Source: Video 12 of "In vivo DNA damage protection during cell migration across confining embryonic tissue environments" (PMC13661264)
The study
The authors image neural crest cells migrating in living zebrafish embryos. They ask how the nucleus copes with narrow spaces between tissues, following its shape, its envelope and DNA damage.

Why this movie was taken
It is part of the live imaging of a DNA damage reporter in mid-trunk neural crest cells (region of somites 7-12) passing from the premigratory region to the migratory region under the somite. Embryos are Sox10::Kalta4;UAS-nls-emGFP, with no drug treatment mentioned. They were mosaically injected with mRNA for mApple-53BP1, a truncated 53BP1 that localizes to DNA double-strand breaks, so cells other than neural crest can carry it too. Left: overlay, neural crest nls-emGFP in green, mApple-53BP1 in grey. Right: mApple-53BP1 alone. Orange (left) and white (right) arrowheads were added by the authors. Maximum projection; anterior left, dorsal up. The methods give 1 min between frames for this reporter; the printed clock is hh:mm and ends at 06:00. The movie opens with a title card. Scale bar 10 µm.

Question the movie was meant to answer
How does the 53BP1 signal in neural crest nuclei behave over time during this transition, and does it change?

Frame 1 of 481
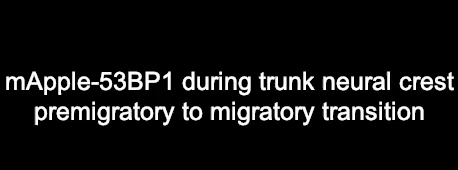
Trunk neural crest cells arise at the dorsal edge of the neural tube, gather there as a premigratory population, and then move ventrally into the narrow space between the neural tube and the somite. In other confined cells, the nucleus, as the largest and stiffest organelle, must deform to pass such gaps, and strong squeezing can strain the lamina, rupture the envelope and lead to DNA breaks. Whether crest nuclei suffer this in a living embryo is what the experiment probes.

Sox10-driven nls-emGFP marks crest nuclei and shows their shape and position. Truncated mApple-53BP1 reports double-strand breaks: 53BP1 binds modified histones on chromatin flanking a break, so a diffuse nuclear pool should condense into bright foci when damage occurs and disperse as repair finishes. Foci are not specific to squeezing, since replication stress also produces them, and 53BP1 leaves chromatin in mitosis. Their timing relative to nuclear deformation and entry under the somite will therefore matter, as will checking that a focus lies within a GFP-positive nucleus, because the mosaic reporter also labels neighbouring tissues.

This opening frame is only a title card naming the premigratory-to-migratory transition; no cells are visible, so the starting state of the nuclei and their DNA is still unknown.

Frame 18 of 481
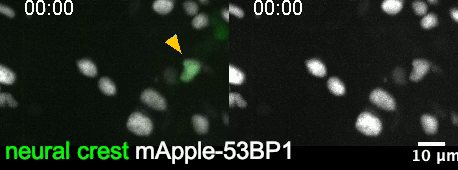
At the start of the recording (00:00), one crest cell carries both reporters, and its nucleus is already misshapen while its 53BP1 remains spread through the nucleoplasm. The arrowed nls-emGFP nucleus is lobed and indented, broader dorsally and tapering ventrally, whereas most surrounding nuclei are smooth ovals. Neighbouring tissue or the cell's own cytoskeleton is probably pressing on it, although a single projected view cannot tell which, or whether the cell has yet entered the space beneath the somite.

Its mApple-53BP1 is slightly uneven but forms no distinct focus, so this deformation is not accompanied by a detectable cluster of breaks. The GFP-negative nuclei around it, non-crest cells that inherited the injected mRNA, also show mostly diffuse signal. Their greater brightness probably reflects mRNA dose rather than damage, so focus formation within the crest nucleus matters more than overall intensity. A second crest nucleus, farther dorsal and posterior, has little or no reporter and cannot be scored.

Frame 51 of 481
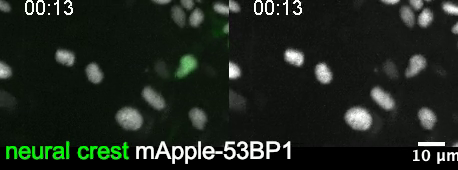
The crest nucleus is being reshaped within minutes without a detectable 53BP1 response. It lengthens along its dorsal–ventral axis and loses much of its lobed outline by 00:07. By 00:13 it is a club, with a rounded dorsal body and a narrow ventral end. Such reversible remodelling suggests a compliant nucleus under changing force, perhaps cytoskeletal pulling or squeezing toward a ventral gap. It has barely advanced relative to the nuclei just below it, so the shape change is not yet evidence of passage under the somite.

Its mApple-53BP1 stays spread through the nucleoplasm, including the tapered end, with only fine unevenness and no persistent focus. Deformation of this degree and duration is therefore not producing visible break clusters, although a delayed response remains possible.

A GFP-negative nucleus nearby also narrows, so shape change is not unique to crest. The anterior GFP-negative pair separates and shifts farther anteriorly than its neighbours, probably by moving in a different tissue layer.

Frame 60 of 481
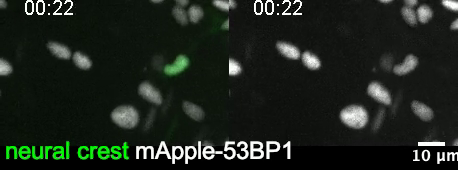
The crest nucleus is pushing its leading end anteriorly and ventrally, redistributing its volume along its length without a detectable DNA-damage response. From 00:13 to 00:22 the narrow ventral end fills out while the dorsal body slims, turning the club into a bent, shallowly waisted bean. Such a change suggests nuclear contents flowing past a local constriction, or the nucleus bending around an obstacle; the projection cannot separate these. The leading end now lies close beside a dim GFP-negative nucleus, but net displacement is only a few micrometres, so entry under the somite remains unproven.

mApple-53BP1 fills both lobes and the waist with no persistent focus. This extends the evidence that bending alone is not producing detectable break clusters.

The ventral-posterior GFP-negative nucleus also elongates. The anterior pair closes its gap almost to contact, so the earlier separation was temporary; these cells are probably rearranging in their own layer.

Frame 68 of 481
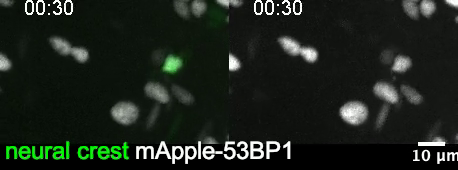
The crest nucleus is giving up its stretched, bent form and rounding up, with its DNA-damage reporter still quiet. Its dorsal end draws in toward the leading end, which stays beside the dim GFP-negative nucleus. The bean becomes a short two-lobed body by 00:25, keeps its notch through 00:29, then becomes compact and angular by 00:30. The rear may be catching up as tension or pinching relaxes; equally, the nucleus may be tipping in depth, which would shorten its projected outline. Net ventral movement relative to neighbours is only a micrometre or two, so it has probably not yet passed under the somite.

mApple-53BP1 remains diffuse, with no persistent focus after about half an hour of repeated reshaping. A faint speck just ventral lies outside the nucleus, so it does not count as a break focus.

The posterior GFP-negative nucleus moves several micrometres anteriorly and dorsally, nearly reaching its neighbour, so cells around the crest are rearranging too.

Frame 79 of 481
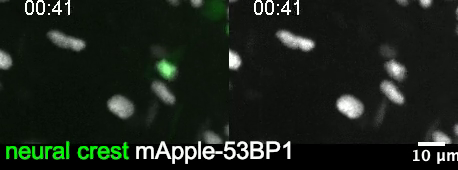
The crest nucleus goes through another cycle of bending and compaction, this time as a neighbouring cell closes in, and its 53BP1 still shows no clear damage response. The nucleus extends a narrow ventral end by 00:32, stays curved and notched through 00:37, then shortens into a compact body by 00:41, about 2–3 µm farther anterior and ventral. The posterior GFP-negative nucleus meanwhile slides dorsally and anteriorly until the two overlap in projection. The neighbour may be pressing on the crest cell, or passing at another depth, so contact is a plausible but unproven cause of the reshaping.

mApple-53BP1 looks patchier in the bent nucleus and brighter centrally at 00:41, but no discrete focus persists. Because the overlapping nuclei add their signals in projection, this brightening cannot be read as break clustering.

The GFP-negative nucleus just ventral narrows and the larger round one becomes oval, consistent with shared tissue deformation or rotation of individual nuclei. The displacement remains too small to establish entry under the somite.

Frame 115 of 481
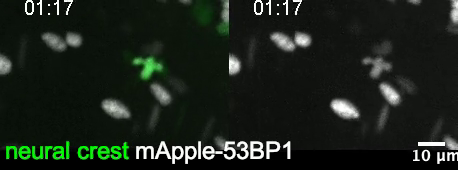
The crest nucleus changes from bending to branching, as if pressed into several gaps at once, yet its 53BP1 still shows no clear damage response. It arches into a horseshoe by 00:47, then by 00:53 buds a slender arm anteriorly that persists and lengthens. By 01:17 a posterior arm joins it, making a multilobed nucleus. Its centre moves about 6 µm anteriorly with little ventral gain, nearly all of it by 00:53 as the horseshoe opens; the branched nucleus then stalls. It may be probing alternative paths between neighbours rather than passing under the somite.

Both nls-emGFP and mApple-53BP1 fill the arms, so these are nuclear lobes; retention of GFP argues against mitosis. Fainter GFP beyond the lobes probably marks cytoplasm and alone does not show envelope rupture.

The 53BP1 signal dims without forming a persistent focus. As a faint GFP-negative nucleus separates posteriorly, lost overlap probably explains much of the dimming, supporting the earlier caution about 00:41; thinning of the nucleus may contribute. Nearby GFP-negative nuclei remain smooth ovals.

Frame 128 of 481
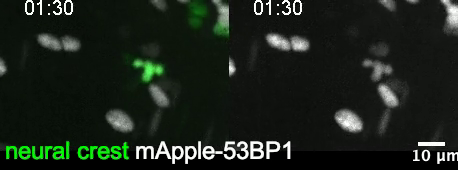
The crest nucleus appears to be shifting its contents between competing lobes rather than committing to one path. Its anterior arm lengthens from 01:17 to about 01:25 into a thin neck with a swollen tip, while the posterior arm shrinks almost into the body. By 01:26 the posterior arm re-emerges, and by 01:30 the anterior one has shortened, leaving a knobbed, three-lobed nucleus. The anterior arm points along the faint GFP I read as cytoplasm, so it is probably following a cell protrusion that failed to draw the rest of the nucleus through. The central body barely moves, so this is not yet passage under the somite.

mApple-53BP1 remains dim and fills every lobe. The small bright knobs match the GFP lobes, so they reflect nuclear thickness, not break foci.

The dorsal-posterior crest nucleus notches from one elongated body into two stacked lobes or nuclei by 01:27. Its GFP stays nuclear in every minute, which makes a division unlikely; deformation or overlap remains possible. It lacks detectable reporter.

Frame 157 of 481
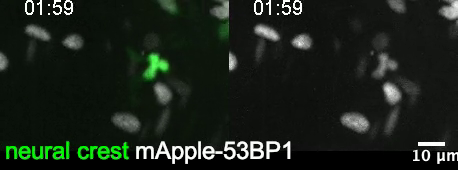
The crest nucleus makes its longest reach into the anterior route and then loses it within a minute. From 01:31 to 01:34 the anterior arm becomes a thread-like neck ending in a bulb about 8 µm from the body, while the posterior lobe empties and leaves a faint pocket of GFP, probably cytoplasm. At 01:35 the arm springs back and the posterior lobe is full again. By 01:37 the arm is gone. The opposite filling and emptying suggests that nuclear contents are displaced from one lobe to another, with a soft nucleus pulled forward and then recoiling when the pull fails. A brief anterior spur at 01:44 also withdraws, leaving a thicker Y-shaped nucleus by 01:59. Faint GFP persists ahead, so the cell still extends farther than its nucleus can follow. The body shifts 2–3 µm posteriorly, but several neighbours drift the same way.

mApple-53BP1 stays diffuse through all the lobes, even the stretched neck, with no persistent focus. A tiny mApple speck without clear GFP appears just dorsal to the retracting tip from about 01:49. It lies outside the nucleus, so it is not a break focus; whether it is a shed fragment or debris is unknown.

The stacked dorsal-posterior crest body is a single bean from 01:32 before it fades, so it was probably one folded nucleus rather than two daughters.

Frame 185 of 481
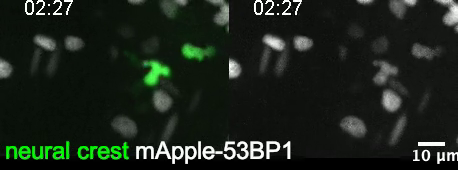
A second crest nucleus threads into view at speed while the first keeps exchanging contents between its lobes. The second cell first sends out thin, faint GFP processes anteriorly from a crest nucleus lying at the posterior edge of the field. At 02:25 a nuclear lobe appears along that path, still linked to the edge. At 02:26 it is a dumbbell, and by 02:27 most of the volume lies in front, with a dim knob trailing on a narrow neck. It covers roughly 10 µm in about four minutes, so a long-extended process is followed by a sudden pull of the nucleus through a tight place. It carries diffuse mApple-53BP1 without a focus, offering a second cell to score.

In the first nucleus, the posterior lobe empties for a single minute at 02:04 as the ventral lobe lengthens, and is back at 02:05. By 02:18 it is swollen, and from 02:22 to 02:27 a short arm reopens anteriorly along the faint GFP process, retrying an abandoned route. The nucleus ends slightly more ventral, but so does the GFP-negative nucleus below it, so passage under the somite is still not shown.

Its mApple-53BP1 remains diffuse. The new arm's tip is relatively rich in mApple at 02:27, but it has reached the earlier extranuclear speck, so overlap is likelier than a new focus.

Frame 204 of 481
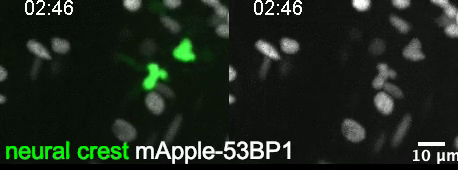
The second crest nucleus recovers from a strong constriction, while the first keeps shifting its volume among its lobes; neither mounts a visible 53BP1 response. In the second cell, the dim posterior knob and its narrow neck, the last of the nucleus to come through, are drawn into the main body between 02:30 and 02:33. A dorsal lobe then rises, making the nucleus compact and triangular by 02:40. Faint GFP left posteriorly may be cytoplasm. The nucleus's further anterior shift of about 3 µm is shared by several neighbours, so it is not clear migration.

The first nucleus loses its thin anterior arm by 02:33, then its posterior lobe shrinks as its ventral lobe lengthens by 02:46, but it has not yet passed under the somite.

mApple-53BP1 stays diffuse in both. The mApple-rich tip disappears with the arm, leaving no focus. The second nucleus brightens in both reporters, consistent with thickening or a change in depth rather than break clustering.

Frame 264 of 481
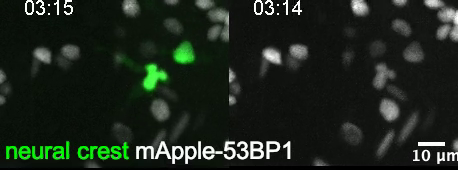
The first crest nucleus now forms its first convincing 53BP1 focus, small and transient. From about 02:49 mApple-53BP1 gathers into a bright point where the lobes join, at the authors' arrowhead. Its local contrast rises by about half above the nucleus's earlier level and stays at that junction, with one brief break, until about 03:06. When the posterior lobe sinks into the body at 02:54–02:55 the point spreads into several along the bend, then reappears once the lobe returns. By 03:08 the signal is nearly even, although the same lobes still meet there. Lobe thickness alone therefore does not explain it well, though the link to lobe movement means it may contribute. The GFP-negative nucleus below stays only finely mottled.

The likeliest reading is 53BP1 gathering at one or a few breaks for about a quarter of an hour, then dispersing. Its dispersal does not prove repair, and its cause is open: the nucleus had already been severely bent for two hours, and replication stress could also produce it. The nucleus hardly advances, so the focus accompanies sustained distortion rather than passage under the somite.

The second crest nucleus necks off a dorsal knob by 03:03, reabsorbs it and rounds up by about 03:11, dimming slightly in both reporters, without a focus.

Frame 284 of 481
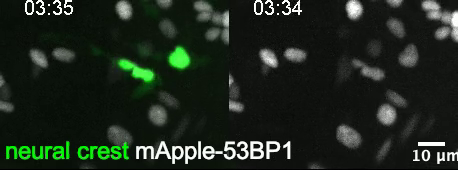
The first crest nucleus now abandons its posterior and ventral lobes and drives into the anterior route, its clearest commitment so far. From 03:18 to 03:28 a fine spike grows from the dorsal lobe along the faint anterior GFP process while the posterior lobe sinks into the body. The ventral lobe, still present in mApple at 03:31, is gone from the GFP view at 03:32. By 03:35 a swollen anterior lobe is joined to a straightened body by a very narrow neck. The slow threading and abrupt withdrawal suggest that anterior pulling, or contraction at the rear, finally overcame resistance. Faint GFP left ventrally fits an emptied protrusion, supporting its reading as cytoplasm.

The nucleus moves about 6 µm anteriorly and slightly dorsally while the ventral GFP-negative nucleus does not follow, so this is real displacement, but not ventral passage under the somite.

mApple-53BP1 fills both lobes without a focus, though damage at this new constriction could appear later. The second crest nucleus also changes shape without a focus.

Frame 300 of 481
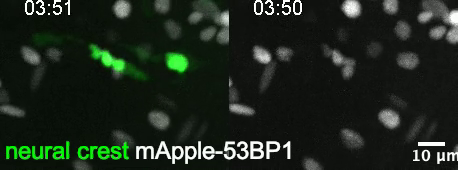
The first crest nucleus clears its narrow neck and carries on anteriorly, now strung out like beads. Between 03:35 and 03:38 the neck stays almost fixed in the tissue while the front lobe swells and the rear one shrinks. By 03:40 the nucleus is one compact rod beyond it. This strengthens the case for an external constriction through which nuclear contents flow. From 03:46 new lobes thread into the anterior process, giving a chain of about three beads by 03:48, which advances little by 03:51.

The nucleus travels roughly 11 µm anteriorly and somewhat dorsally, far more than its neighbours. The faint GFP behind it narrows into a trailing tail, so the whole cell is probably migrating with its rear retracting, but not ventrally under the somite.

mApple-53BP1 fills the beads without a distinct focus, so passing this neck causes no immediate detectable break cluster. The mApple lobe below the rear bead lacks GFP, so it is a neighbouring nucleus overlapping or touching it.

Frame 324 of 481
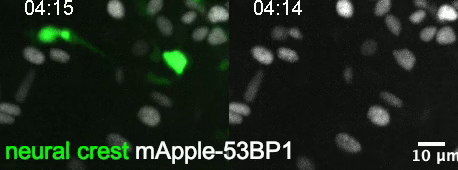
The first crest cell now migrates quickly anteriorly, and its nucleus threads through what looks like a second fixed constriction without a visible 53BP1 response. The beaded nucleus sends a fine leading spike into the anterior process by 03:55–03:59 and is drawn into a rod about 17 µm long by 04:03. From 04:07 a waist stays nearly fixed in the tissue while the front lobe fills and the rear shrinks to a small knob by 04:15, the same transfer of contents seen at the first neck.

The nucleus covers about 20 µm in 24 minutes, anteriorly and dorsally, while the nearby GFP-negative pair hardly moves. More than half of this comes in one burst of about seven minutes, from 04:00 to 04:07, so travel is saltatory, with slow threading between quick advances. The trailing GFP thins to a thread, consistent with rear retraction. The mApple body left behind confirms that it was a neighbour's nucleus.

mApple-53BP1 remains diffuse. Its front lobe is dimmer than the rear knob, perhaps through depth or unequal distribution, but neither shows a distinct focus. The second crest nucleus becomes angular, also without one.

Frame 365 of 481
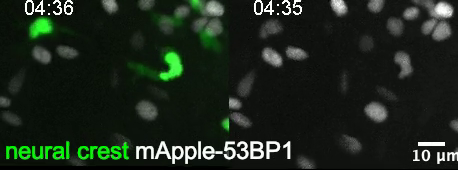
The two crest cells now swap roles: the first finishes threading its nucleus and slows, while the second begins stretching its nucleus toward a new process. In the first cell, the rear knob empties almost completely within about a minute, leaving one rounded nucleus by 04:16. This supports flow of nuclear contents through a constriction, and the rounding suggests quick elastic recovery. The nucleus then bends into a bean and shifts only a few micrometres dorsally and anteriorly by 04:36, while its GFP tail fades.

The second nucleus, arrowed at 04:16, tapers ventrally by 04:22 and curves into a crescent by 04:36. Its ventral end turns anteriorly to meet a faint GFP process that has lengthened, so the cell is probably pulling its nucleus around an obstacle into that protrusion. The body moves only slightly ventrally, so entry beneath the somite remains unproven.

mApple-53BP1 spreads through both nuclei without a persistent focus. The first shows no clear delayed response about 20 minutes after its second constriction.

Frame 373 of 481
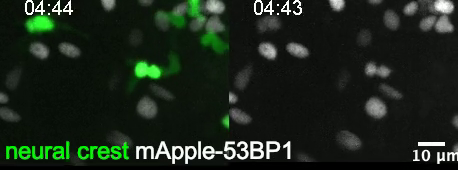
The second crest cell pulls its nucleus around the corner abruptly, then the nucleus stalls in a dumbbell shape. The crescent holds until 04:37. By 04:39 its dorsal arm has swung through the bend into an anteriorly directed rod, and by 04:40 the rear tapers behind two lobes. This sudden release suggests that anterior pulling or rear contraction overcame a local resistance. The faint GFP left in the vacated bend keeps its angled shape, supporting its reading as cytoplasm not yet retracted.

The nucleus gains about 9 µm anteriorly but little ventrally. From 04:41 to 04:44 its waist persists while the rear lobe rounds up, so it may be held by another constriction. A faint process now points ventrally from the front lobe, a possible next route, but entry under the somite is still unproven.

mApple-53BP1 looks patchy at 04:39, then fills both lobes without a persistent focus; the patches probably reflect folding. The first nucleus flattens into an oval, also without one.

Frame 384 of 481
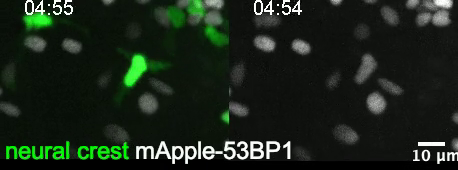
The second crest cell frees its nucleus from the dumbbell waist and turns it into the ventral process, the clearest ventral reorientation so far. The two lobes hold until 04:46. The rear one then empties into the front, leaving a small knob in mApple-53BP1 at 04:47 and none by 04:49, which supports a constriction rather than two overlapping lobes. The resulting triangular nucleus stretches more slowly, its tip entering the ventral-anterior process to form a club about 12 µm long by 04:55. Its tip moves several micrometres ventrally while its dorsal end stays put, so this is extension into a new route rather than completed passage under the somite.

The angled GFP trail fades to a short posterior stub, consistent with rear retraction, while a fine dorsal-anterior process suggests the cell is still exploring.

mApple-53BP1 fills the whole club without a distinct focus, so neither clearing the waist nor turning has caused an immediate detectable break cluster.

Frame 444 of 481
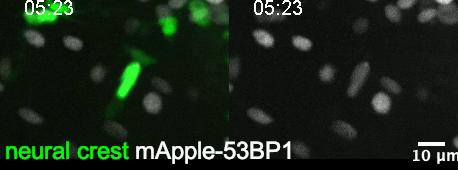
The second crest cell now moves its nucleus bodily into the ventral route, and a small 53BP1 point appears at the nucleus's rear just after it slips free. The dorsal end stays near the junction of the processes through 05:15, with a waist that is shallow at 05:05 and clearer at 05:13–05:17. Within about two minutes the dorsal lobe is drawn through, and by 05:19 the nucleus is a slim rod, about 15 µm long, which has moved 4–5 µm ventrally and anteriorly by 05:22. Neighbouring nuclei do not follow, so this is real ventral migration, though without the somite boundary complete passage beneath it is unproven. The posterior stub and dorsal-anterior process now join as a GFP wedge behind the nucleus, so that process is probably becoming trailing cytoplasm rather than an exploratory route.

At 05:22–05:23, mApple-53BP1 is dimmer overall but shows a brighter point at the dorsal tip, where the authors' arrowhead points. No such point stood out in the preceding minutes, and its contrast is about 40% above the nucleus's own earlier level. Breaks may have formed as the rear squeezed free, but the tip is narrow and the point spans only about a minute here, so its persistence matters.

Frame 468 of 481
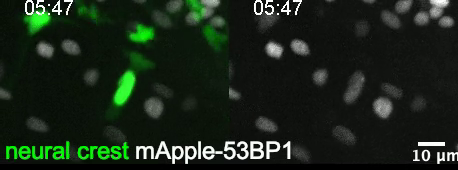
The second crest cell has settled in its ventral route, and the 53BP1 point at the rear of its nucleus fades and then returns. The bright dorsal point in mApple-53BP1 lasts until about 05:29–05:31, eight or nine minutes after it appeared, while that end is drawn to a narrow tip. By 05:35 the tip has rounded off and the signal is mostly even. From about 05:42 a weak point shows again, and by 05:47 it is distinct, now on the posterior edge about 2 µm nearer the nucleus's middle. The return on a rounded edge, where no narrow tip remains, supports small 53BP1 clusters rather than thickness alone. Whether this is the same site or a new one is unclear, and the fading does not prove repair. The nucleus becomes slightly shorter and thicker, probably as tension relaxes, and gains only a micrometre or two ventrally on its drifting neighbours.

A third crest nucleus, without detectable reporter, moves about 11 µm anteriorly and slightly ventrally in about eight minutes, stretching and then hooking around a dim GFP-negative nucleus by 05:31. It then stops just dorsal to the GFP wedge, probably as a follower; the wedge may partly be its own protrusion.

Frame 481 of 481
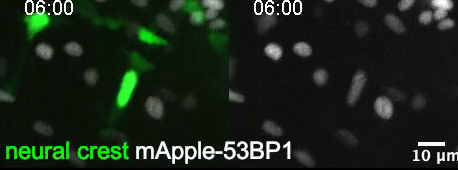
The second crest cell holds its nucleus in the ventral route while its faint leading process lengthens ventrally and thins toward a dim neighbouring nucleus by 06:00. The cell front is probably exploring ahead, with the nucleus still confined as a slim rod that barely advances. The GFP wedge stays against its rear while the third crest nucleus changes from a ragged shape to a posteriorly tapered one, favouring the wedge as the second cell's trailing cytoplasm.

The mApple-53BP1 point on the dorsal-posterior edge of the second nucleus remains distinct, with fluctuating brightness, until about 05:55, then flickers and blends into mild mottling by 06:00. Its contrast matches the earlier point at the tip, so this nucleus has had two short episodes of 53BP1 clustering after moving ventrally, each under about 15 minutes.

Overall, 53BP1 stays mostly diffuse in the two scored nuclei despite severe deformation, with only small, transient foci. Most squeezing here produced no detectable break clusters, but this does not exclude smaller damage or establish repair.

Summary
Trunk neural crest cells squeeze between neural tube and somite, and the nucleus, their largest rigid organelle, must deform to follow. mApple-53BP1 reports whether that strain produces clusters of DNA double-strand breaks. The first double-labelled crest nucleus bent and rounded up until about 00:41, then branched into shifting lobes while its cell advanced little; at 01:31–01:34 it reached far into the anterior route and recoiled within a minute. From 03:18 it committed to that route, threaded two apparent constrictions (about 03:35–03:40 and 04:07–04:16), travelled more than 30 µm and rounded up. The second nucleus threaded into view from the posterior edge at 02:24–02:27, curled into a crescent by 04:36, swung through the bend at 04:37–04:40, cleared a waist by 04:49, turned ventrally by 04:55, and slid along that route by 05:22. It remained a slim rod at 06:00. 53BP1 stayed mostly diffuse, with small foci at about 02:49–03:06 in the first nucleus and 05:22–05:31 and 05:42–05:55 in the second. The second cell's ventral move best fits the premigratory-to-migratory transition, but no tissue boundary is labelled, so passage under the somite is inferred.

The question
Largely answered for two cells. 53BP1 remained mainly diffuse and did not change durably, but it did change briefly at both sites the authors mark. In the first nucleus a point at the lobe junction lasted about 16 minutes; in the second a point at the rear lasted about 8–9 minutes, then one returned nearby for about 13. Each rose roughly 40–50% above that nucleus's own earlier local contrast, while a GFP-negative neighbour stayed even. They are weak, and thickness may contribute. The strongest squeezes (03:35–03:40, 04:07–04:16, 04:37–04:49) produced no immediate focus. In the companion movie of premigratory crest (Video 13), a focus of similar contrast lasts about 20 minutes in a smooth oval nucleus, so such foci do not require severe deformation. The movie therefore supports severe deformation with only transient, small break clusters. It cannot exclude smaller or later damage, prove repair, or establish how typical this is.

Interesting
1. Nuclear contents seem to flow through necks that stay fixed in the tissue, the front lobe filling as the rear empties (03:35–03:40, 04:07–04:16). This suggests a very compliant nucleus, perhaps with a sparse lamina, as proposed for confined mouse germ cells (PMC12998503). Flow is fairly certain; the cause is not. Label membranes and matrix, and raise lamin levels in crest cells.

2. The first nucleus extended and withdrew lobes for over two hours before following a faint GFP process anteriorly. Its posterior lobe emptied for a minute or two and refilled (01:33–01:34, 02:04, 02:54–02:55), as the anterior arm or ventral lobe lengthened in the first two cases. Nuclear lobes may sample competing routes, or may simply follow protrusions and pulses of contraction. Confidence is moderate for the behaviour, low for choice. Image actin and myosin with the nucleus, and ablate one protrusion.

3. The second nucleus's focus appeared at its trailing tip within about three minutes of the rear lobe slipping free. Rear release might strain chromatin locally. Confidence is low: one event, and the first nucleus cleared two necks without one. Image more cells in 3D with a second damage marker, an envelope-rupture reporter and S-phase label, and compare uncrowded crest cells.

